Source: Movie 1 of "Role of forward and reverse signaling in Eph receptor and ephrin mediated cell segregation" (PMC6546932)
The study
The authors use human HEK293 cell lines stably overexpressing the receptor EphB2 or its transmembrane partner ephrinB1, and ask what signalling through each protein does to cell behaviour when the two populations are mixed.

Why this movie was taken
It shows individual cells in a low density mixed culture on a chambered slide. EphB2 cells are green and normal (wild type) ephrinB1 cells are red. The colours are cell tracker dyes (CMFDA green, CMRA red) that mark which line a cell belongs to; they do not report signalling. Single panel, widefield fluorescence time lapse, 20x objective. The methods state one image every 3 min; many file frames are repeats (about 21 distinct of 84). No clock or scale bar is visible in the frames seen.

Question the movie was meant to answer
How do the shape, edges and position of a green cell and a red cell change, if at all, before, during and after any contact between them?

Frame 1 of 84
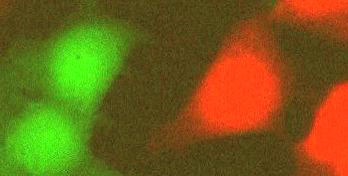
Two HEK293 populations that differ in one half of a contact-signalling pair face each other here across bare substrate. EphB2 is a receptor tyrosine kinase, and its partner ephrinB1 is itself a transmembrane protein, so neither can signal at a distance. The membranes must touch, after which EphB2 clusters and signals forward into its cell while ephrinB1 can signal in reverse into its own. In other systems this signalling acts through Rho-family GTPases and actin to collapse protrusions and drive cells apart, although separation also requires the bound complexes to be cleaved or internalised (PMC5836524). The experiment asks which cell responds to contact, and how.

The pair is not in visible contact, though an encounter before filming cannot be ruled out. The central ephrinB1 cell is spread and polarised, with a thick body, a broad extension that meets or nearly meets the ephrinB1 neighbour above it, and a tapering protrusion reaching toward the EphB2 cells, its tip still short of them. The two EphB2 cells lie close together, joined or overlapped by thin, dim cytoplasm, and the upper one has a fairly straight margin facing the gap. Because the tracker fills cell volume, thin lamellae look faint, and fine processes could already cross the gap unseen. The protrusion is probably exploratory, but one frame cannot show whether it is advancing.

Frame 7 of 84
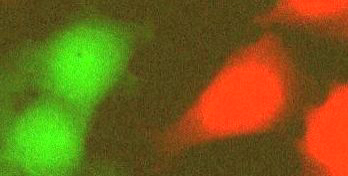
Both cell types are remodelling their edges before any visible contact, so this looks like baseline motility rather than an Eph/ephrin response. Only one new time point is recorded here, probably about 3 min after the first. The upper EphB2 cell has broken its straight margin by pushing two small, faint protrusions into the gap, probably driven by local actin polymerisation at the membrane. Its body has hardly moved, so it is probing rather than migrating.

The central ephrinB1 cell's body has not advanced. Its process toward the EphB2 cells stays short of them but holds its reach, its faint tip splaying into two points, while its body becomes more oblong and shifts a little away from them. Its opposite extension narrows to a point, and the neighbouring ephrinB1 cell above now shows a tapered process near that tip. Ordinary contractility and shifting adhesion could explain this. An unseen touch by fine filopodia cannot be excluded, but the EphB2 cell's outgrowth gives no sign of collapse.

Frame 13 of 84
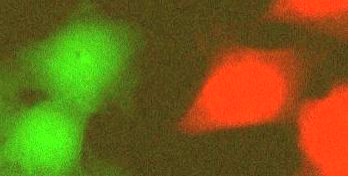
The ephrinB1 cell is pulling in its long processes, still with no visible EphB2 contact. In what is again a single new time point, its process facing the EphB2 cells has shortened to a blunter point, widening the gap. The tapered extension toward the ephrinB1 neighbour above has gone too, replaced by a flatter margin with a thin lamella at one corner, and a very faint veil, probably new lamella, lies off its upper side toward the gap. Loss of adhesion at the tips plus actomyosin contraction would explain this.

The withdrawal is not from all its own kind: its rear edge pushes forward and now meets, or overlaps, the other ephrinB1 neighbour on its far side. So it lets go of one ephrinB1 cell while joining another, and the loss of two processes at once needs no repulsion by EphB2, though a brief touch by unseen filopodia remains possible.

The upper EphB2 cell keeps probing: its two small protrusions have given way to a broader, dim fringe facing the gap, while its body barely moves. That is spreading rather than the collapse expected from strong forward signalling.

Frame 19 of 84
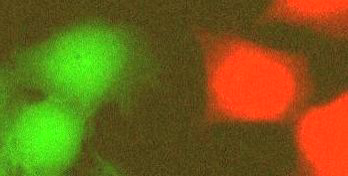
The ephrinB1 cell has swapped one leading protrusion for another, still with bare substrate between it and the EphB2 cells. In this single new time point, its process toward the lower EphB2 cell is fully withdrawn. A thin lamella now runs along the whole gap-facing side and peaks in a pointed upper corner, where the faint veil lay before, which supports reading that veil as new lamella. The body is rounder and has moved away by about a sixth of its width, while its far side keeps its apparent contact with the ephrinB1 neighbour there. Probably the old tip lost adhesion and was pulled in by actomyosin while actin polymerisation built the new edge; traction at that ephrinB1 contact may have helped draw the body back. Renewed spreading toward the EphB2 cells argues against sustained repulsion.

The upper EphB2 cell has drawn in its top spike while its dim fringe reaches a little farther into the gap, and a thin process, probably from the lower EphB2 cell, has appeared below. Both sides are still exploring.

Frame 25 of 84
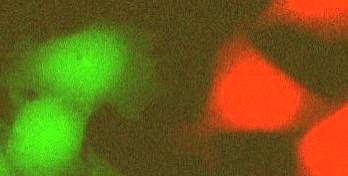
The ephrinB1 cell is rotating its protrusive activity again, now sending a broad, very faint lamella from its lower corner toward the EphB2 cells. The pointed upper corner built one time point ago has been pulled in and replaced by a blunter lamella nearer the neighbouring ephrinB1 cell above. This turnover within about one imaging interval suggests local actin assembly and adhesion that fail to stabilise, rather than committed migration.

On the opposite side, a thin sheet now spans much of the gap to its ephrinB1 neighbour, strengthening the case for contact there. The margin above it has become smooth and straight, probably under tension between two anchored ends, and the body has shifted slightly that way.

The upper EphB2 cell's fringe has filled out into a broader lamella with a lobe below. Both populations are thus extending into a narrowing gap, with no visible contact and no repulsive collapse.

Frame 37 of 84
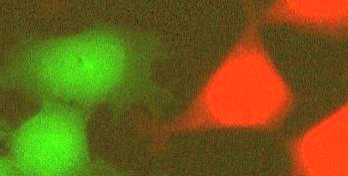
The ephrinB1 cell has now stabilised a protrusion toward the EphB2 cells and is shifting its weight that way. Over two new time points, probably about 6 min, the faint lower lamella becomes a tapered process that thickens at its base and then pushes out a thin forked tip. This one persists, unlike the earlier protrusions, probably because new adhesions held while actin assembly continued at the tip. At the opposite side, the sheet joining it to the far ephrinB1 neighbour shrinks to a blunt corner and clear substrate opens, so a contact that had lasted several time points is released. The body moves slightly toward the EphB2 cells, as expected if rear release lets front traction win. A third process narrows as it reaches, and probably joins, the upper ephrinB1 cell.

The upper EphB2 cell's dim lamella also reaches farther, its lower lobe now close to the ephrinB1 process. A first touch through thin membrane is possible here, but neither edge has collapsed. The two EphB2 bodies have drawn slightly apart, still bridged by faint cytoplasm.

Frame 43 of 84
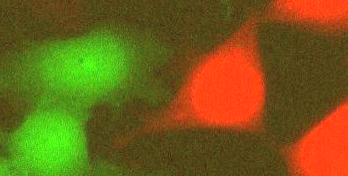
The ephrinB1 cell is now translocating toward the EphB2 cells. In one new time point, its rear corner is pulled in and the body, rounder now, moves forward by roughly a quarter of its width. The rear edge travels farther than the front, so rear release and actomyosin contraction probably let the body follow adhesions already made ahead. The process loses its forked tip and becomes a single thin taper reaching closer to the lower EphB2 cell, with a short gap still visible. A second process, broader than before, stretches to the upper ephrinB1 neighbour and may touch it, holding a taut, straight rear margin.

The upper EphB2 cell's dim lamella also advances, and now meets or nearly meets the ephrinB1 process and a faint veil along that cell's gap-facing side. First contact is therefore likely, though blur could mimic it. Neither edge collapses, so any touch is either too recent or too slight to have triggered visible repulsion.

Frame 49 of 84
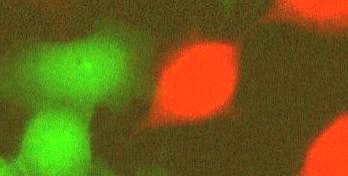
The ephrinB1 cell has let go at the rear and surged toward the EphB2 cells, so its motion is still approach rather than repulsion. In one new time point its body advances by more than a third of its width, its fastest step so far. The long process to the upper ephrinB1 neighbour is gone, leaving a small corner, while that neighbour keeps a short point aimed back at it. Probably the rear attachment failed and stored actomyosin tension pulled the body forward. The process toward the lower EphB2 cell also shortens, partly by retracting and partly because the body moves up behind it.

The upper EphB2 cell's body stays almost put, but its dim lamella reaches less far and its lower lobe has drawn back, as the ephrinB1 front arrives beside it. The faint edges of the two cells now overlap, so they probably touch, although widefield blur could contribute. The EphB2 withdrawal could be the first local forward-signalling response, but ordinary edge turnover would look similar. Masking by the brighter ephrinB1 cell is less likely, because the EphB2 dye still shows where the two edges overlap.

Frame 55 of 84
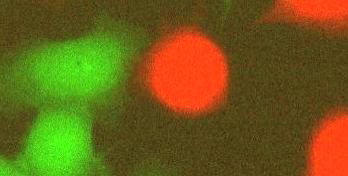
The ephrinB1 cell has rounded up beside the EphB2 cell instead of moving away, as the EphB2 cell loses much of the lamella facing it. In one new time point the ephrinB1 cell becomes nearly circular, losing both the process toward the lower EphB2 cell and its rear corners, while its body still edges slightly toward the upper EphB2 cell. Raised cortical tension with loss of peripheral adhesions would do this. Timing fits a reverse-signalling response to contact, but recoil after the rear release or early mitotic rounding would look the same, and another ephrinB1 cell, far from any visible EphB2 cell, also pulls in its edge. Rounding is not complete: a dim veil, probably new lamella, extends toward the upper EphB2 cell and overlaps its faint edge.

Opposite that veil, the EphB2 cell's fringe shrinks by about two fifths of its area, its largest loss so far, while the dim lamella at its upper corner is almost unchanged and carries a faint spike. Such localised withdrawal fits forward signalling at a touch point better than general retraction does, although blur leaves contact itself unresolved.

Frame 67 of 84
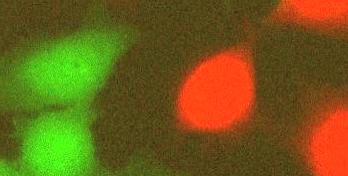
The two cells now separate, the first sequence here that looks like contact repulsion. Over the first of two time points the EphB2 cell finishes losing the dim fringe facing the ephrinB1 cell, leaving a straight, sharp margin, while its upper corner stays extended and its body barely moves. That retraction was under way while the ephrinB1 cell was still approaching, so the EphB2 edge responds before the partner leaves. Forward signalling collapsing lamella through Rho-family GTPases and actomyosin would fit, but this margin resembles the straight edge the cell had at the start, so ordinary turnover remains possible.

Meanwhile the ephrinB1 cell respreads into a triangle, which weakens early mitosis as the reason for its rounding. It sends a thin process to, or nearly to, the junction between the EphB2 cells and a faint veil to the far side. By the next time point that process is gone and its body has retreated by more than a third of its width, leaving bare substrate. It travels along the line of the far-side veil, toward an ephrinB1 neighbour that now extends its own dim lamella to meet it, and a thin strand reaches the upper ephrinB1 cell. Reverse signalling could repolarise it this way, but traction from the veil plus tip detachment would suffice.

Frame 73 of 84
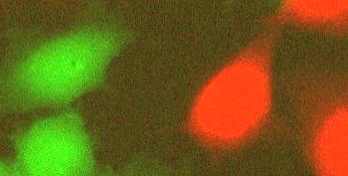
The ephrinB1 cell keeps moving away after separating, now re-polarised toward its own kind. In one new time point its body shifts by nearly a quarter of its width and elongates into a teardrop, leaving a mostly smooth edge toward the EphB2 cells. A broad tapered process reaches, and probably touches, the upper ephrinB1 neighbour, but the body moves mostly across the line to that neighbour, so pull along the process alone does not explain the path. It heads instead toward the other ephrinB1 neighbour, whose broad dim lamella has spread and meets its faint far-side edge; traction there, with weak adhesion at the EphB2-facing edge, is a likelier cause.

The upper EphB2 cell is still withdrawing without visible contact: its straight margin becomes notched, its upper corner shortens slightly, its body has begun to shift away, and the dim cytoplasm linking it to the lower EphB2 cell near the former touch point retracts, opening substrate. In HEK293 mixes studied elsewhere, EphB2 cells move faster for about 6 min after leaving an ephrinB1 cell (PMC5550979), and ligand-bound EphA2 signals for a limited time as it is internalised (PMC4560775), so forward signalling could outlast touch. Ordinary contraction or loss of an EphB2–EphB2 attachment would look the same.

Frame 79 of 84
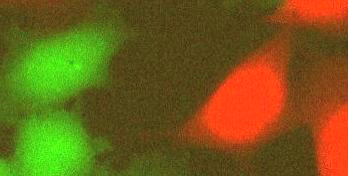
The ephrinB1 cell keeps retreating, but both populations are probing the gap again, so any repulsion looks transient. In one new time point its body moves about a sixth of its width from the EphB2 cells, straight toward the ephrinB1 neighbour on its far side, and the dim lamellae between those two cells now merge. Its process still joins the upper ephrinB1 neighbour as well. It is thus back in apparent contact with its own kind on two sides, and traction at the far-side contact is the likelier contributor to the shift.

Facing the EphB2 cells, its smooth edge becomes a taper with a very faint tip. Part may be a tail left as the body moves, but it extends slightly beyond the previous edge, suggesting some new outgrowth. The lower EphB2 cell pushes out a short spike toward it, and a dim EphB2-labelled lamella below that cell has crept farther along the substrate. Dim cytoplasm refills the cleft between the two EphB2 cells on the side away from the gap, while the end near the former touch point stays open and the upper EphB2 cell's corner still draws in slightly. Protrusion has therefore resumed, but not where the cells met. Bare substrate remains between the two populations.

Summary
EphB2 and ephrinB1 are both membrane-bound, so they can signal only where cells touch. In other systems, binding remodels actin through Rho-family GTPases and can drive cells apart. The file holds 14 distinct images, each shown six times; if they are 3 min apart, the movie covers about 39 min. For roughly the first 12 min (frames 1–25), the ephrinB1 cell built and withdrew protrusions in several directions and held a contact with an ephrinB1 neighbour, without visible EphB2 contact, while the upper EphB2 cell spread into the gap. From about 18 to 24 min (frames 37–49), the ephrinB1 cell stabilised a leading process, released its rear and approached, with first touch likely at frames 43–49. It rounded up at about 27 min (frame 55) as the EphB2 cell lost the lamella facing it, a loss complete by about 30 min (frame 61). By about 33 min (frame 67) the ephrinB1 cell was retreating. By about 39 min (frame 79) the bodies were slightly farther apart than at the start, the ephrinB1 cell had rejoined two ephrinB1 neighbours, and both populations were probing again.

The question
The movie answers this partly. Before contact, both cells remodel their edges, and the ephrinB1 cell changes shape and then approaches (frames 1–43). During probable contact, the EphB2 fringe opposite it draws back, the ephrinB1 cell rounds up, and it then respreads with a last thin process near the EphB2 cells (frames 49–61). Afterwards, the EphB2 edge is straight and then notched and its body shifts slightly away, while the ephrinB1 cell retreats toward its own kind and elongates (frames 67–79). This sequence fits transient repulsion. Apparent contact lasts only about 6–12 min, against a mean of 25 min for EphB2 cells meeting ephrinB1 cells in another HEK293 study, where 84% of collisions led to collapse (PMC5550979). However, thin membrane and blur leave contact unproven, the ephrinB1 cell also withdrew before visible contact (frame 13), and one encounter without a control cannot assign the response to forward or reverse signalling.

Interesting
1. The ephrinB1 cell rounded up almost completely before retreating (frame 55). Reverse signalling could have raised cortical tension, but recoil after rear release is equally possible. Confidence is low to moderate. Membrane and myosin reporters, with signalling-deficient ephrinB1 across many encounters, would test it.

2. The EphB2 cell lost about 70% of the lamella facing its partner while its upper corner stayed extended (frames 43–61), and this began while the ephrinB1 cell was still approaching. Forward signalling may therefore act locally, though the edge only returned to its state in the first frame. Confidence is moderate for the local loss and low for its cause. Kinase-dead EphB2 alone would not settle it, because such cells still collapsed in 70% of collisions with ephrinB1 cells (PMC5550979); EphB2 lacking its cytoplasmic domain, with a local RhoA or Rac1 biosensor imaged by TIRF, would be a stronger test.

3. The dim cytoplasm linking the two EphB2 cells retracted after the encounter; it returned on the side away from the gap but not near the former touch point (frames 73–79). Forward signalling might briefly weaken adhesion between EphB2 cells there, but the bodies had already drawn apart by frame 37. Confidence is low. N-cadherin, the main classical cadherin of HEK293 cells (PMC5550979), imaged in EphB2 pairs exposed to clustered ephrinB1-Fc or control Fc, would test it.

